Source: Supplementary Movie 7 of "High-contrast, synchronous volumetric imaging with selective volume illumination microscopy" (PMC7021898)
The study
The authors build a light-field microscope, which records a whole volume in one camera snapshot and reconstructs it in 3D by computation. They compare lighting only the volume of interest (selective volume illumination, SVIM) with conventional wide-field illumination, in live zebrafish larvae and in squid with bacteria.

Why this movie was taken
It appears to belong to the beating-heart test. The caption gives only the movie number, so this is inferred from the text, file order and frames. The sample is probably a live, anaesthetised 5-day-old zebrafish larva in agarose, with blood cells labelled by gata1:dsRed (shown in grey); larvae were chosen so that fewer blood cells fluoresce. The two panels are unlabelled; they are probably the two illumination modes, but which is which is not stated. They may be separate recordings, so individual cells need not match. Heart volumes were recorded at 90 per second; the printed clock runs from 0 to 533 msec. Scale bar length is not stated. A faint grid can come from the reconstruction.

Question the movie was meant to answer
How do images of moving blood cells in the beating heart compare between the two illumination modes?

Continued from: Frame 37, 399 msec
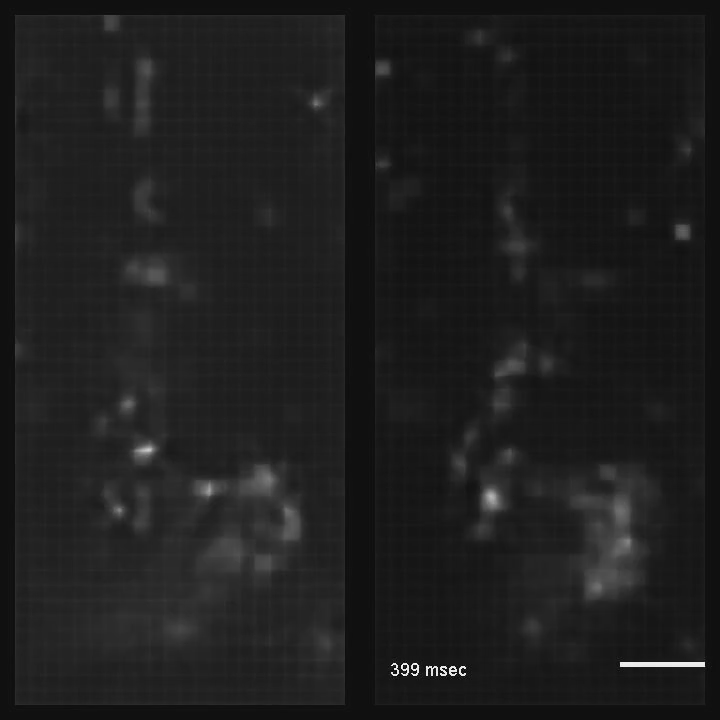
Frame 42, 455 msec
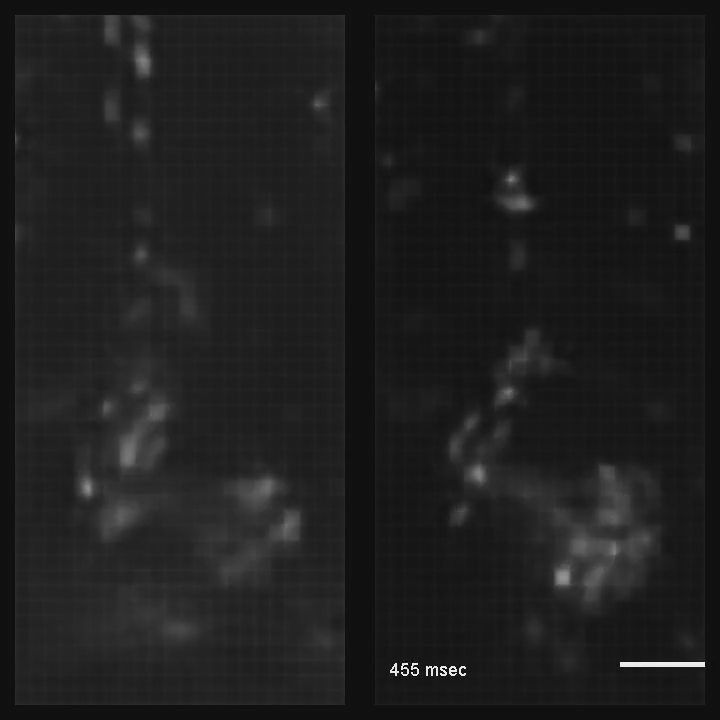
Atrial systole begins again in both hearts, the first slightly ahead, ending the pause after ejection. The first heart's ventricle barely changes until 422 msec, while a bright cell waits at the atrium's ventricular side. At 433 msec that signal smears toward the ventricle, and by 444 msec a streak bridges the two chambers. By 455 msec the atrial pool has dimmed, and the ventricle holds spread, smeared cells, with one pushed out to the wall away from the atrium, as expected if incoming blood stretches the relaxed chamber. The earlier bridge formed at 177 msec, so about 255 to 265 msec separates the two, still close to four beats a second.

The second heart's atrium first broadens, probably with venous blood, until about 444 msec. An oblique trail then strengthens toward its ventricle, whose cells shift away from the atrium, but the pool has not yet shrunk, so emptying is only starting.

Arterial cells keep creeping outward without a new surge, supporting bulbus recoil behind a closed outlet valve.

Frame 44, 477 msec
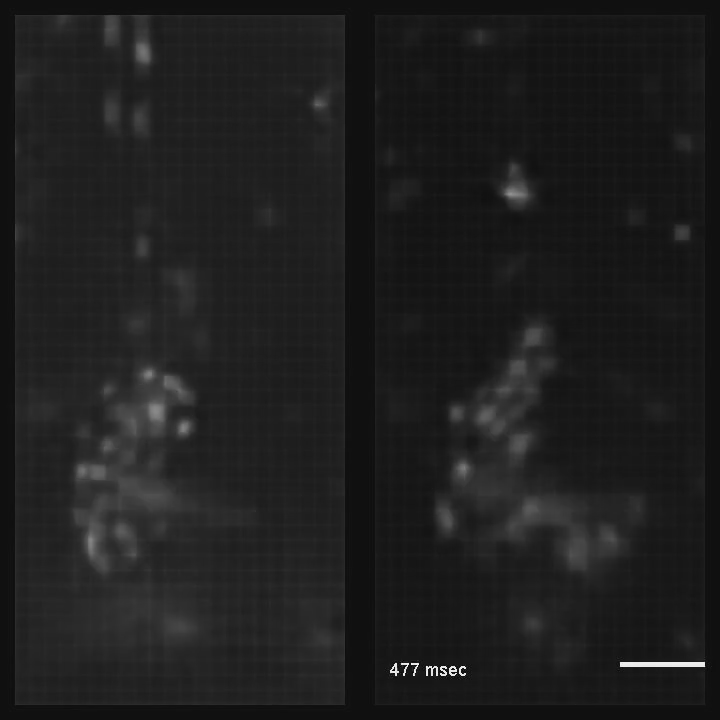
Atrial systole is now emptying both atria into relaxed ventricles, with the first heart nearly finished and the second in its main transfer. The first atrium's pool collapses into a band aimed at the ventricle by 466 msec, and by 477 msec only a faint tapering streak remains. Its ventricle now holds many separate cells, and those opposite the outlet have moved farther out and form a cup again. This shape recurs from the last beat, supporting it as the inner wall of a stretched cavity.

The second ventricle's cells smear at 466 msec, then sharpen and spread as the chamber widens. Its atrium shrinks mainly in the second step, confirming that the earlier trail was the start of emptying. A bright cell at the atrial margin stays put until 466 msec, then cannot be followed.

No ejection surge appears. Beyond the second outlet, a fading cell drifts toward the ventricle, as one did before the last ejection, so slow backflow within the bulbus probably recurs each beat.

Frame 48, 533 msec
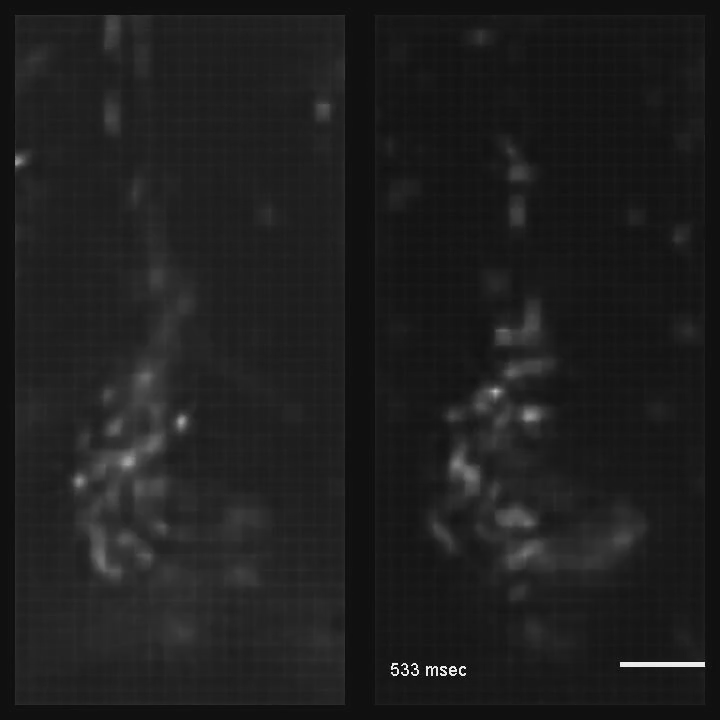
Both hearts finish diastole and start their third visible ejection, so the record spans just over two cycles at about four beats a second. The second heart's atrial pool crosses into the base of its ventricle by 488 msec and sharpens there into cells by 499 msec, probably as inflow slows. Both filled ventricles then stay almost still through 511 msec, repeating the earlier end-diastolic pause that fits atrioventricular conduction delay.

The clock then skips to 533 msec, so the onset itself is not shown. By then the first ventricle ejects: cells near its outlet smear into a stream up the artery, while the cup opposite barely moves, so blood nearest the exit again leaves first. The second heart is probably at an earlier stage, since only its neck cells clearly smear and rearrange while most ventricular cells stay in place. Faint blood returns to both atria, with a curved band in the second, consistent with refilling as they relax.

Before ejection, faint signal beyond both outlets drifts slightly toward the heart. The first's lies where a cell ran off into a side branch last beat, so it may be forward flow in an arch artery. The second's is still beside the neck at 533 msec, off the axis of the stream, so it may sit near the bulbus wall, where backflow could persist.

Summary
The larval heart works as two pumps in series: the atrium collects venous blood and fills the ventricle, which ejects it into the arteries. Labelled blood cells trace this cycle, while muscle and valves are inferred. At 0 msec both ventricles are filled. The first ejects from about 11 msec and the second from about 44 msec, while both atria refill. By 99 msec the ventricles have narrowed around their remaining cells, and both atria hold blood. After a pause, the atria empty into relaxed ventricles from about 177 to 222 msec, leaving these full and nearly still at 244 msec. Ejection restarts at about 266 msec, and by 344 msec blood divides among probable pharyngeal arch arteries at two levels. The atria empty again from about 433 to 499 msec, and a third ejection is under way in the first heart at 533 msec, starting in the second. The record therefore spans just over two cycles, about 255–267 msec each, or nearly four beats a second. The second panel seems to skip about 45 msec between 44 and 55 msec, which makes its first beat look shorter. Between ejections arterial cells mostly creep outward, consistent with elastic recoil of the bulbus behind a closed valve. A companion movie, apparently of the labelled heart wall, supports this: the bulbus widens by roughly a third to a half during ejection and narrows again as the ventricle refills.

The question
This movie answers it partly. Both modes capture blood cells through filling and ejection, but the second panel has a darker background, so cells stand out better. At 99 msec its ventricle and atrium contain more separate cells, whereas much of the first atrium is a low-contrast pool; at 244 msec its filled ventricle shows finer spots and gaps. Fast blood smears in both (344 and 533 msec), so exposure limits each. The second panel is probably SVIM, but no label confirms this. Different beat phases and cell distributions prevent matching of individual cells, and display scaling is unknown, so the size of the advantage cannot be judged.

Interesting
1. Several faint spots stay fixed while blood moves, at matching positions in both panels (for example, beyond the ventricle opposite the outlet). They could be non-circulating labelled cells or autofluorescent pigment cells. With the matching chambers and arteries, they suggest one larva imaged twice. Confidence in one larva is fairly high, but low on what the spots are, since reconstruction artefacts could also persist. An unlabelled sibling and a pigment-free larva would test this.

2. Some cells remain in both ventricles at end-systole (99 and 344–366 msec). They could be ordinary residual volume, or cells held between trabeculae. I am fairly sure they remain, but not why. A muscle or endocardial reporter, with cell tracking over many beats, would separate these.

3. In the second panel, cells near the outlet slip toward the heart after ejection (377–399 msec), and single cells drift back beyond it as the ventricle fills (199–266 and 455–511 msec). These positions fall within the bulbus outlined in the companion movie, so slow backflow there is plausible, but brief valve reflux or movement of the valve plane could also contribute. Confidence in the drift is good, in its cause low. Faster imaging with labelled valves and vessel walls, comparing larvae with disrupted valves, would test it.

